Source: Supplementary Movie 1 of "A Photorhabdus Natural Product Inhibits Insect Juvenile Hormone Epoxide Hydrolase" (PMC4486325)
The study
The authors identify small urea lipids made by this insect-killing bacterium, work out how they are made, and test them and related synthetic ureas on insect enzymes, immunity and development. One enzyme tested, juvenile hormone epoxide hydrolase (JHEH), helps break down juvenile hormone (JH).

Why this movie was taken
To compare embryonic development of the beetle Tribolium castaneum under different treatments. Four panels, left to right, one embryo each: PBS control, DMSO control, 10 µM methoprene (a JH III mimic used as an insecticide, chosen as positive control), and 10 µM HB71 (compound 13, a known synthetic urea inhibitor of JHEH). Greyscale fluorescence; the available text does not state the marker, beetle line, microscope or embryo orientation. The printed clock runs from 00:00 to 50:00 h, one time point every 15 min (201 frames), played at 5 frames per second. Scale bar 100 µm.

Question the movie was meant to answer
Does either compound change how the embryo develops compared with the PBS and DMSO controls, and if so, when and how?

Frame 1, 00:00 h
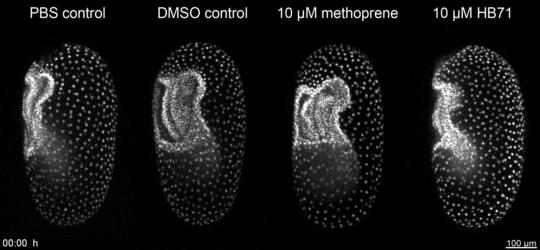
Each Tribolium egg holds a germ rudiment that will become the beetle, a yolk that feeds it, and two extraembryonic epithelia, the serosa and amnion. From other work, the rudiment gastrulates and the serosa closes over it. The germband then elongates, segments and retracts, the membranes rupture and withdraw, and the flanks close dorsally over the yolk. Juvenile hormone is kept in check partly by breakdown, including by JHEH. Methoprene mimics the hormone directly, whereas HB71 should raise it only where the embryo makes JH and relies on JHEH, so its effect could come later or be weaker.

All four embryos appear to be in gastrulation. The signal looks nuclear: crowded nuclei mark the rudiment, with broad head lobes toward the anterior, while sparse, evenly spaced nuclei mark the flat serosa. The long furrow, clearest in the DMSO and methoprene embryos, is probably where mesoderm is internalising. Behind the sharp posterior rim, the tissue dims to a diffuse glow beneath scattered serosal nuclei, so the amniotic fold has probably covered the posterior germband, leaving the serosal window open over the head and trunk.

The PBS and HB71 embryos are seen more from the side, so their narrower germbands reflect viewing angle; no treatment effect can be inferred yet.

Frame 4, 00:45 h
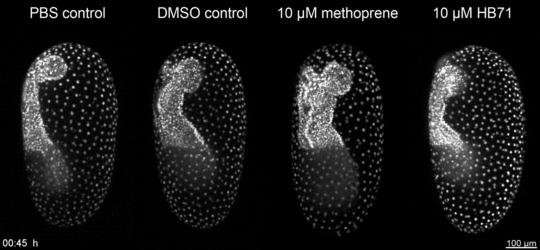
All four embryos are finishing gastrulation and moving into germband extension. The broad rudiment is condensing into a longer, narrower band, with a rounded head lobe now standing out anteriorly and, most clearly in the PBS and methoprene embryos, the glow of the covered posterior germband reaching further toward the posterior pole. Cells probably intercalate toward the midline (convergent extension), helped by mesoderm moving inside; the ventral furrow fades in the controls as its lips presumably meet.

The serosal window is probably closing too. The sharp rim around the DMSO rudiment softens within half an hour, and the notch in the HB71 embryo's ventral outline smooths out, as expected if the serosa is drawing over the ventral side. The serosal edge itself cannot be followed, so closure is inferred.

The methoprene embryo still shows furrow-like lines and both head lobes, but it is viewed more ventrally and may have started slightly younger. Both treated embryos are making the same movements as the controls, so neither compound visibly disturbs early morphogenesis.

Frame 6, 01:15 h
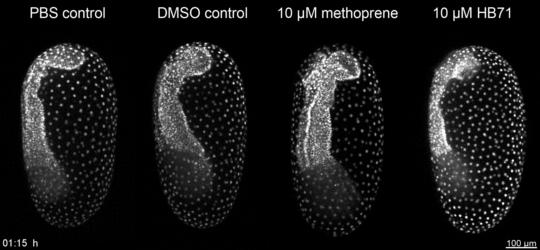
The germband is now clearly extending in all four embryos. Over half an hour each trunk becomes longer and straighter, and narrower in the PBS, methoprene and HB71 embryos, while the head lobes shift to the anterior pole and, in the PBS embryo, spread around it. Cells are probably still intercalating toward the midline, which lengthens the tissue faster than division alone could.

Larger, widely spaced nuclei now overlie the PBS, methoprene and HB71 head lobes, which supports serosal closure over the head, though the closing rim itself is never seen.

One correction: the bright-to-dim border moves posteriorly, most in the PBS and methoprene embryos, whereas a closing window's edge should move anteriorly. It more likely marks where the germband dips into the yolk.

The methoprene embryo keeps a midline line, which straightens as the trunk lengthens, so it is elongating too. Neither compound visibly blocks extension, and the remaining differences fit viewing angle and starting age.

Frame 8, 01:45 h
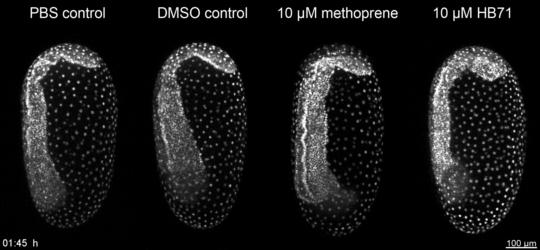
Germband extension continues in all four embryos, and the anterior end is now wrapping over the egg's pole. In the PBS, DMSO and methoprene embryos, the rounded head lobes flatten into a band that reaches toward the far side within half an hour. HB71's head lobe makes the same move but stays rounder, much as in PBS at 01:15, so it may be slightly younger.

Posteriorly, dense surface tissue advances into the region of diffuse glow, most strikingly in the methoprene embryo, while the glow barely moves or shrinks. This supports a dip into the yolk that shifts posteriorly as the trunk lengthens, probably still driven by intercalation.

Methoprene's bright lengthwise line is most likely its ventral midline: it continues from the closing furrow, and crowded nuclei lie on both sides, the far strip ending in its own edge. Similar lines now appear in the PBS, DMSO and HB71 trunks, so the line is not peculiar to methoprene. In these more lateral views it could be either the midline or the germband's far margin, exposed as the band narrows or rolls; HB71's visible trunk widens, which favours some rolling. Neither compound visibly alters extension.

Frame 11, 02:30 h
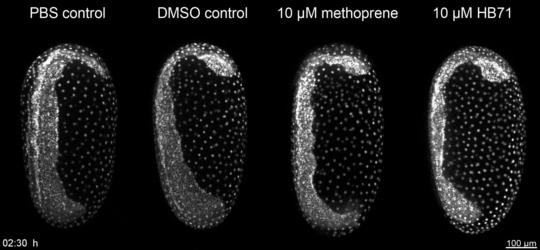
The germband is still extending in all four embryos, and most of the new length now goes posteriorly. Its tail end reaches the posterior pole and starts to curve toward the far side, furthest in the methoprene embryo, while the head lobes hardly advance. Continuing intercalation probably drives this, perhaps with addition of tissue from the posterior growth zone. Crowded nuclei replace the diffuse glow at the HB71 tail by 02:00, so that end has probably come closer to the surface; a blurred, deeper-looking patch remains at the methoprene tip.

The germband also shifts sideways beneath the serosa. HB71's visible trunk widens, then narrows by 02:30, and PBS's turns further into view. Where the lengthwise line is clearest in HB71, only sparse serosal nuclei lie beyond it, so it is more likely the germband's other margin than its midline.

Gentle scalloping along the methoprene trunk could be folding or early segmentation, but similar waves appear in HB71. Neither compound visibly blocks extension; differences in tail position fit age and rolling.

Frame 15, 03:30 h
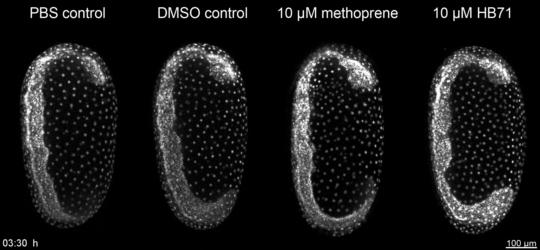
The germband keeps extending in all four embryos, and its tail now rounds the posterior pole and heads anteriorly along the dorsal side. Methoprene's tail goes furthest, starting from a shallow hook and climbing well up the far flank, mostly after 03:00. DMSO's and HB71's follow. Continued intercalation, plus growth-zone tissue, is probably pushing the tail around the egg because the head lobes barely advance. PBS's tail is harder to compare: its lengthwise line, whether midline or far margin, shifts from well inside the outline to near the egg's edge, so the trunk is rolling out of view and its narrowing is partly apparent. In other work, the Tribolium germband also rotates within the serosa during this period [PMC6047830], so such rolling is expected.

Rounded bulges now mark the trunk margin in every embryo, strongest in HB71 and newly distinct in PBS. They are few and uneven, so they may reflect buckling of a lengthening band or early segmentation, but not a drug effect.

The serosal nuclei stay sparse and evenly spaced, with no visible sign of disruption. HB71's broad tail and methoprene's slender one probably reflect viewing angle; neither compound visibly impairs extension.

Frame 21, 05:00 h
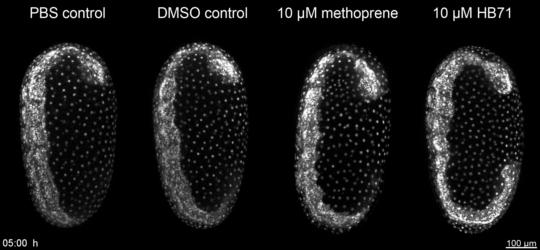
The germbands are nearing full extension while their trunks divide into repeated units. Faint transverse grooves cross the PBS trunk by 04:30, and HB71's anterior and middle trunk resolves into blocks by 05:00; methoprene and DMSO show weaker scalloping. This repetition makes early segmentation more likely than simple buckling for the bulges noted earlier. In other work, Tribolium adds segments sequentially from the posterior growth zone, and visible grooves follow as cells fold between them.

HB71's tail changes most: it slims and climbs roughly 80 µm up the dorsal flank, consistent with intercalation plus some rolling. DMSO's and methoprene's tails instead dim to a faint glow on that flank. They have probably sunk into the yolk or rolled out of view, since neither trunk nor head shows the shortening expected of retraction.

Methoprene's head lobe narrows, but the whole egg shifts and tilts after 04:30, so viewing angle contributes. The serosa stays evenly spaced throughout, and neither compound visibly halts extension or segmentation.

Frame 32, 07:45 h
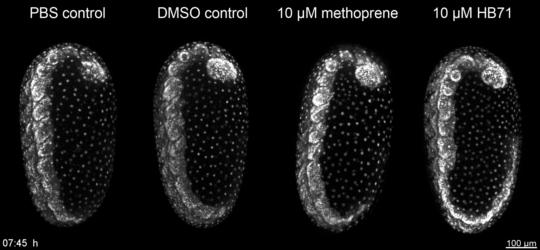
The embryos are moving from segmentation into regional patterning, and the anterior and middle germband is probably raising limb buds. Blurry blocks along its margin sharpen into rounded, bright-rimmed lobes, mostly between 06:00 and 06:45, as expected of epithelial outpocketings seen partly end-on. Small rings appear near the anterior pole by about 06:45 in PBS, methoprene and HB71, and by 07:15 in DMSO. From other work, the small lobe nearest the head knob fits an antenna, the next ones mouthparts, and the larger ones behind them legs, though their identities remain uncertain. Some bulges I called early segments may therefore be appendage primordia.

The visible head lobe also rounds into a compact knob in DMSO, methoprene and HB71, probably through local folding and growth. PBS's stays dimmer, perhaps because it lies deeper.

The germband also finishes extending: HB71's tail tip climbs roughly 60-70 µm further up the dorsal flank, mostly by 07:00, while thinning to an edge as the embryo rolls. The serosa remains evenly spaced. DMSO's slight lag shows ordinary variation between embryos; neither compound visibly disrupts this patterning.

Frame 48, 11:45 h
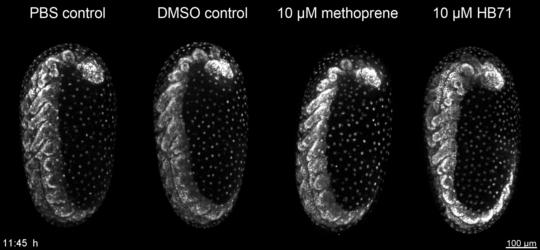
The embryos are growing their limb buds into true appendages. The rounded lobes along the anterior and middle trunk lengthen into slanting fingers with free tips pointing ventrally and posteriorly, clearly by 09:00 in PBS, DMSO and methoprene, and by 09:45 in HB71. Division plus cell rearrangement in the limb epithelium probably drives this. The longest fit legs; the smaller, more intricate lobes near HB71's head fit mouthparts. This supports limb identity for the anterior lobes, while the posterior ones, which stay short and rounded as they sharpen in PBS and HB71, are more likely abdominal segments.

The head lobes narrow and crease, and the front of the germband pulls slightly away from the anterior pole, leaving serosal nuclei over the gap in DMSO and methoprene, which suggests head compaction. At the other end germband retraction is probably starting: after standing furthest forward until about 09:00, HB71's thin tail tip slips back roughly 35-60 µm by 11:45, though rolling may contribute. In other recordings, retraction likewise begins about a third of the way from serosal closure to serosal rupture [PMC12705995].

HB71's brief lag resembles its earlier age offset. The serosa looks intact, and neither compound visibly impairs limb outgrowth.

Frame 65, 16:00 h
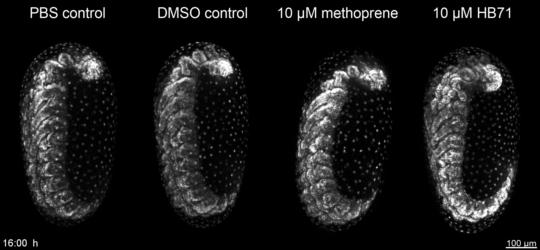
The embryos are shifting from limb outgrowth to building the body wall. In all four, a smooth lateral band beside the limbs broadens and the trunk's dorsal edge advances roughly 15-40 µm over the yolk along most of the trunk, gradually rather than in a sudden step. Flank epithelium is probably dividing and spreading, an early preparation for dorsal closure. Some rolling may add to this, but HB71's ventral edge stays in place while the band beside its limbs widens.

The separate leg fingers become tightly packed, slanting ridges, probably because the legs lengthen and fold against the ventral side. Behind them, the short rounded lobes align into regular transverse blocks, best seen in PBS and HB71, which supports their identity as abdominal segments. HB71's mouthpart-like lobes also crowd together, consistent with head compaction.

HB71's tail thickens while its faint tip recedes a little further, mostly by 13:45, so retraction is proceeding slowly. The serosa remains evenly spaced, and both treated embryos follow the controls; methoprene's larger anterior gap partly reflects its tilt.

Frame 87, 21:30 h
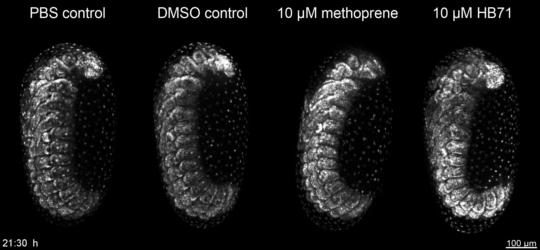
The embryos are now plainly retracting their germbands while the trunk thickens and segments deepen. HB71 shows this best: its tail tip withdraws gradually, roughly 60 µm down the dorsal flank, while the thin tail becomes a short row of broad blocks. Shortening with widening suggests that cells change shape and rearrange along the trunk, so rolling alone is unlikely. Tails also thicken in PBS and DMSO, and methoprene's pulls back slightly, but their tips are harder to follow.

Grooves sharpen between abdominal segments in all four, and the flanks edge further over the yolk in PBS and methoprene, preparing for dorsal closure. A small bright body stands out near the thorax-abdomen boundary in every embryo by 21:30. It is probably a pleuropod, a glandular first-abdominal appendage, though its identity is unproven.

HB71's leg region blurs, perhaps because the legs turn away or lie deeper; methoprene's head dims similarly. The serosa stays intact, so neither change establishes a drug effect.

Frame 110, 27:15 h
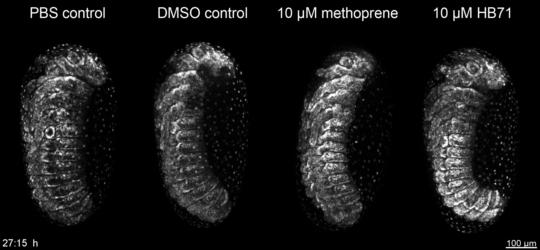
The embryos are completing germband retraction while head and trunk become separate body regions. HB71's tail shortens by another 30-40 µm or so, and methoprene's and DMSO's draw in toward the posterior pole as their terminal segments thicken. HB71's tail still curves furthest dorsally, but it also reached furthest before, so this does not show a drug delay.

A deep groove now divides the head from the thorax, developing gradually and sharpest in PBS, methoprene and HB71. The bright head knob flattens into a broader mass as its lobes probably fuse into the head capsule; the ring there may be an antenna base seen end-on.

PBS's small trunk body opens into a ring and the others form crescents, which supports a cupped, glandular pleuropod. The flank widens dorsal to this landmark in PBS and HB71, so growth over the yolk is not merely rolling. The serosa still covers the yolk, so membrane rupture has not begun, and both treated embryos keep following the controls.

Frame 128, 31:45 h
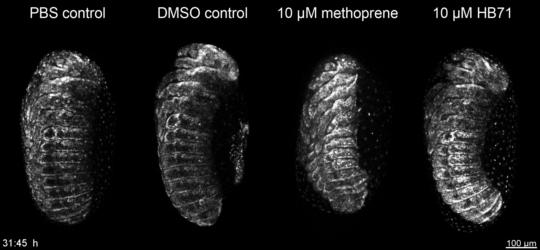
The DMSO embryo is withdrawing its extraembryonic membranes from head to tail. Scattered serosal nuclei still cover its yolk at 30:15. By 30:30 the head swells free and nuclei gather along an edge behind it; at 31:15 this edge slants across the flank while speckled membrane still sheathes the rear abdomen; by 31:30 the tail is clear and the nuclei are packing into a dorsal strip. From other work, the amnion opens first in an anterior-ventral cap and the contracting serosa then drives withdrawal, squeezing the abdomen as the edge passes over it [PMC4786423].

The PBS, methoprene and HB71 embryos still have scattered serosal nuclei over the yolk. PBS's flank spreads further dorsally, and its head is pressed into a blunter outline by 31:45; HB71's flank also widens while its tail straightens.

Methoprene's body shortens by roughly 55 µm, about a tenth of its length, between 30:00 and 31:45: its tail draws some 35-40 µm from the posterior pole and its head retreats slightly, leaving serosal nuclei over the gap. The other three shorten by about 20 µm at most. Its membranes are probably tightening without yet opening, which could be an early drug effect, although tilt could contribute. PBS has not clearly ruptured either, so delayed rupture cannot be attributed to either compound.

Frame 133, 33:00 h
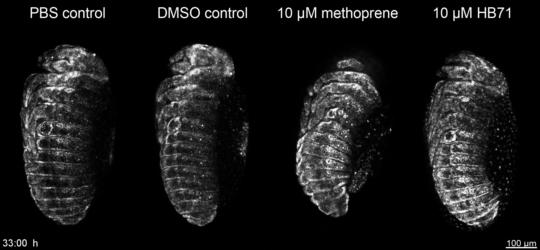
The PBS and methoprene embryos are now withdrawing their membranes. PBS's serosa goes from scattered nuclei to a dorsal strip between 31:45 and 32:30, its head springing outward by 32:00 and its tail clearing last; the strip then narrows and fades, while DMSO's shrinks more slowly. The serosa is probably still contracting by actomyosin tension and drawing the flanks dorsally.

Methoprene's withdrawal also runs from head to tail. Its anterior trunk is freed from 32:15 and bends dorsally by 32:30. At 32:45, folded segments bulge past a tight membrane rim while speckled membrane still sheathes the tail; by 33:00 the tail is almost clear, the abdomen widens and nuclei crowd beside it. This takes about 45 minutes, no longer than DMSO's withdrawal, and some abdominal squeezing is normal [PMC4786423], so neither the speed nor the sheathed tail is abnormal. The strong dorsal bend and the bulging folds are: the membrane may constrict this body unusually hard, much like the belt seen when Tribolium membranes tear in the wrong place [PMC4786423]. Its head now looks small, but a diffuse glow beside it suggests that much of the head has turned out of focus.

HB71's serosa still covers its yolk as its head outline blunts, as PBS's did before rupture. Its lag fits its earlier age offset.

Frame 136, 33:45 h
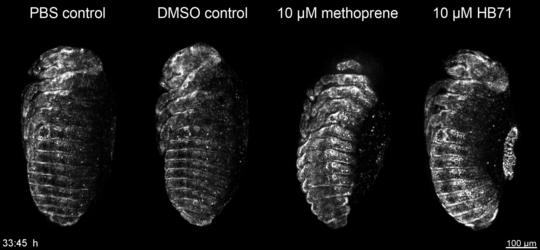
HB71 is now withdrawing its serosa, and shows most clearly how the membrane contracts. Scattered nuclei still cover its yolk at 33:00; by 33:15 an arc of crowded nuclei marks a retreating edge behind the head, with uncontracted serosa still posterior to it. By 33:30 the sheet has gathered into a dorsal strip, which shortens from roughly 250 to 175 µm by 33:45. The nuclei pack together rather than vanish, as expected of cells contracting under actomyosin tension. HB71 therefore does not block rupture, and its fast withdrawal resembles PBS's.

Methoprene's nuclear cluster moves from beside the tail toward the mid-dorsal side as the abdomen straightens, so its late-freed tail has probably been released. Its trunk stays deeply creased and its flank narrow over the yolk, while DMSO's spreads nearly to the dorsal outline as its serosal strip fades, consistent with dorsal closure plus some rolling. Methoprene may be closing more slowly, but its tilt and later rupture prevent a firm conclusion.

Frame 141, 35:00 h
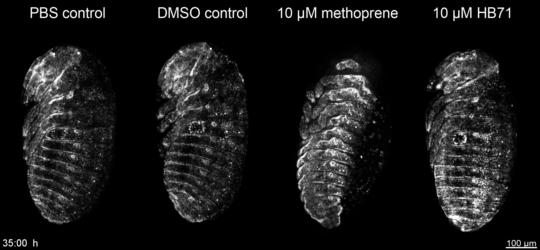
Dorsal closure is advancing quickly in the controls and HB71, while methoprene's lags far behind. HB71's serosal strip shortens further, to roughly 130 µm by 34:30, and slips out of view at the dorsal edge by 34:45. In other work, such a contracted serosa folds into a dorsal organ and degenerates [PMC3828757]. Finely speckled flank tissue meanwhile covers the once-dark yolk and the bent abdomen straightens. The embryo then rolls: its pleuropod shifts 50-60 µm dorsally, mostly after 34:30, so rolling also helps hide the strip.

PBS and DMSO roll similarly, and the head-thorax groove slants as the head settles ventrally in PBS and HB71. Small bright spots along the flanks are probably tracheal openings.

Methoprene changes little: its thoracic edge creeps about 20 µm dorsally but its abdominal edge hardly moves, so a narrow, creased flank still lies beside yolk with scattered nuclei. HB71 ruptured later yet closes sooner, so late rupture does not explain this lag. A methoprene effect on closure is now likely, though this is one tilted embryo.

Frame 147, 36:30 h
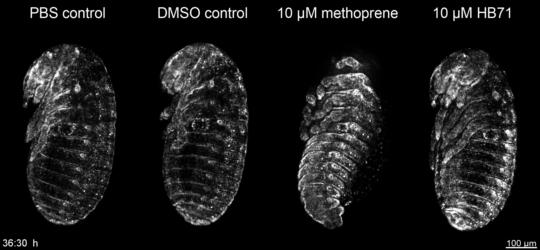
HB71, PBS and, slightly, DMSO are turning within their eggs as closure finishes. HB71's pleuropod travels roughly 100 µm dorsally, more than half of it by 35:30, then slows almost to rest. The tracheal-opening row moves with it, while legs and mouthparts emerge ventrally, so this is mainly whole-body rolling rather than flank growth. Membrane withdrawal may have left the body free to settle; its cause is not visible. The exposed legs are long, slender and folded back along the abdomen, so HB71 has not prevented limb elongation.

Segmental flank tissue now reaches the dorsal outline in these three embryos, consistent with closure, although rolling hides the dorsal midline.

Methoprene's dorsal edge moves perhaps 15-40 µm, most at mid-trunk, as its tracheal spots shift: closure is creeping forward, or the body is rolling slightly. Yolk still lies beside the creased trunk and the tail stays hooked. Its limbs, still tapering fingers just after release, round up into short knobs. They may be contracting or failing to grow, or turning end-on as the body shifts. Methoprene thus diverges further, while HB71 matches the controls.

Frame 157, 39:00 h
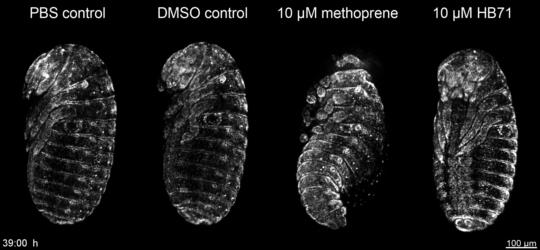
HB71 resumes rolling slowly after its near-pause, bringing its ventral side into view as its pleuropod moves about 40-50 µm further toward the dorsal outline. The roll exposes three pairs of long legs converging on the midline, as expected of normal limb outgrowth. Behind them, a strip of crowded nuclei runs along the abdominal midline, probably the ventral nerve cord beneath its epidermis.

DMSO makes a quicker turn, largely by 37:00, revealing a bent leg. PBS jerks briefly: its body shifts back a few micrometres by 38:30, then roughly 10 µm forward by 38:45 as its legs splay from the trunk. This may be an early muscle contraction; in other work, muscular movement follows the end of dorsal closure [PMC12705995]. In both controls, segment grooves now reach the dorsal outline more sharply, consistent with a closed body wall, although the dorsal midline stays hidden.

Methoprene's trunk broadens slightly, but its tail hooks more tightly around yolk that remains uncovered. Its appendages separate into short, rounded knobs as more of them come into view, making true stunting or retraction more plausible, though foreshortening remains possible. It shows no comparable jerk. HB71 still shows no comparable defect.

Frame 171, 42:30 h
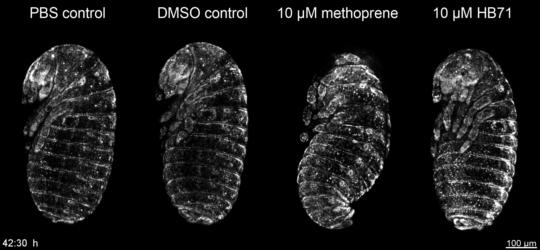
Methoprene's flank finally spreads over the remaining visible yolk, hours later than the controls'. Abdominal grooves lengthen toward the dorsal side from about 39:30, the scattered nuclei beyond them disappear, and by 41:00-41:15 segmented tissue forms a continuous dorsal outline down to the hooked tail. The tracheal openings also shift dorsally, so some rolling contributes, but the lengthening grooves favour real epithelial spreading. This comes roughly nine hours after release, against about four to six in the controls. The dorsal midline is hidden, so proper fusion is not shown; the outline pinches in sharply before the tail, leaving the body in a sigmoid bend. Its knob-like appendages also persist, supporting a lasting defect in body form.

HB71's legs draw forward, with the leg tips on one side moving anteriorly by perhaps 80 µm, mostly after 40:15. As they uncover the abdomen, segment grooves appear across its ventral midline and the nuclear strip becomes less distinct. The legs are probably flexing while the ventral epidermis matures and the nerve cord condenses. PBS and DMSO legs likewise separate more clearly, so HB71 still resembles the controls.

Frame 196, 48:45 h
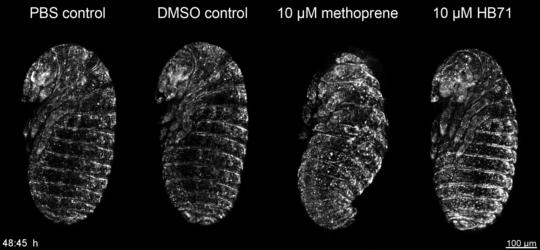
The control and HB71 embryos are now maturing within an established larval body plan, whereas methoprene's epidermis is losing order. In PBS and DMSO, sharp segment grooves persist and the legs lie neatly folded, with little growth or rolling. From other work, the epidermis is probably secreting larval cuticle at this stage, but cuticle is not visible here.

HB71's legs swing back over the anterior abdomen, their tips moving roughly 30-40 µm, mostly by 43:30, then lie long and parallel. Forward-then-backward movement fits flexing legs, possibly muscle-driven. HB71 still matches the controls.

In methoprene, the ring-shaped flank structures fade, mostly between 44:30 and 46:45, and the abdominal grooves blur into coarse speckling and fine wrinkles. The rings dim in the controls too, but their grooves stay sharp. Overall brightness appears evened out between time points, so the loss of pattern carries more weight than the dimming. Methoprene's epidermis may be crumpling or degenerating, though cell death is unproven. Its appendages crowd against the trunk and stay short, so late closure has not restored normal form.

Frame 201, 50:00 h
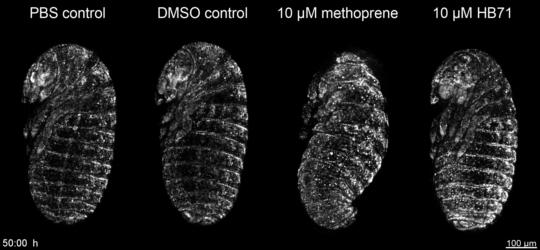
All four embryos hold their form through this last interval, with no further rolling, closure or limb growth. PBS, DMSO and HB71 keep sharp segment grooves and long, folded legs. HB71's leg tips stay in place, so its earlier leg movement has paused, although brief twitches could be missed between time points. Methoprene's body stays bent, wrinkled and short-limbed, but neither its outline nor its coarse speckling visibly worsens, which argues against rapid degeneration without showing that the tissue is healthy.

Methoprene's clear divergence thus began around membrane withdrawal, with body shortening from about 30:15 and strong bending at 32:30-33:00, and continued through delayed closure. Excess JH-like signalling probably disturbs late morphogenesis and epidermal maturation while sparing gastrulation and segmentation. In firebrat embryos, early exposure to a JH mimic likewise spares segmentation and limb budding but blocks dorsal closure and suppresses limb growth [PMC10994664]. A bent, constricted body alone is not proof, since self-constriction during closure has also been recorded in an untreated transgenic embryo [PMC12705995]. HB71 causes no visible defect by 50 h. It may enter poorly, JHEH may not limit hormone breakdown here, or JH esterase may compensate. With one embryo per treatment and no view of hatching, later or subtler effects remain possible.

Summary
The beetle embryo builds its body as a germband on yolk, enclosed by the serosa and amnion, then removes these membranes and closes its back. All four embryos finish gastrulation in the first hour or so. They then extend, probably by cell intercalation and posterior growth, until about 07:00-09:00 h. Segment-like blocks appear by about 05:00, limb buds by 06:45-07:15 and finger-like limbs by 09:00-09:45. Germbands begin retracting at about 09:00-11:45, best seen in HB71, and shorten and thicken until about 27:15.

The serosa withdraws from head to tail, within about an hour in each embryo: DMSO from 30:30, PBS from 31:45, methoprene from 32:15 and HB71 from about 33:00. In the controls and HB71 its nuclei pack into a dorsal strip, consistent with contraction, and flank epithelium covers the yolk by about 36:30 as these embryos roll.

Methoprene's body shortens by about a tenth before its membranes open, then bends strongly as they pass over it. Its flank covers the visible yolk only by about 41:15. It keeps a sigmoid body and knob-like appendages, and its segment grooves blur. The other three hold sharp grooves and long, folded legs to 50:00.

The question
The movie answers partly. The methoprene embryo diverges clearly from both controls, but only late: early movements, segmentation and limb budding look normal (00:00-21:30). Body shortening at 30:15-32:00 may be the first sign. The bend is evident from 32:30-33:00, the lag in closure unmistakable at 35:00, and the altered form persistent at 50:00. Closure is delayed by hours; its dorsal midline is hidden, and the authors' caption says that closure was not completed properly. The speed of membrane release is normal, and its small-looking head is partly out of focus, so neither counts as a defect.

HB71 shows no visible defect. Its membrane withdrawal at about 33:00-33:45 is slightly late, consistent with an early age offset, and its closure and limbs match the controls. DMSO resembles PBS, arguing against a solvent effect. One embryo per treatment cannot establish frequency or exclude subtle effects, and JH levels, JHEH inhibition and hatching are not shown.

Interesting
1. Methoprene's membranes seem to squeeze the body before and during release: it shortens from 30:15, and at 32:45 folded segments bulge past a tight rim. A sheathed, squeezed abdomen is normal for a short time (DMSO at 31:15) [PMC4786423], but this body stays bent. JH-like signalling may delay opening or misplace the tear. I am confident of the shortening and bend, not of the cause, because self-constriction also occurs in an untreated embryo [PMC12705995]. Labelled amnion, serosa and myosin in many embryos, with laser cuts, could test this.

2. Methoprene's limbs lengthen normally at first (09:00) and still taper at 33:00, yet look like short knobs after 36:30. Later limb growth may fail, or limbs may retract, rather than budding being blocked; in firebrats, a JH mimic suppresses limb growth after budding [PMC10994664]. Confidence is moderate because some limbs are seen end-on. Three-dimensional leg measurements, cell-death staining and timed methoprene doses would help, with knockdown of the JH receptor Met testing pathway dependence.

3. PBS, DMSO and HB71 roll after membrane withdrawal, HB71 most, while methoprene barely turns. PBS then jerks (38:15-38:45), and HB71's legs swing (39:00-43:30), as muscular movement is expected after closure [PMC12705995]. Rolling may need complete release, and the jerk and leg swing may reflect muscle activity. I am confident of the movements, not the causes. Faster imaging with muscle paralysis or membrane cutting could separate these.

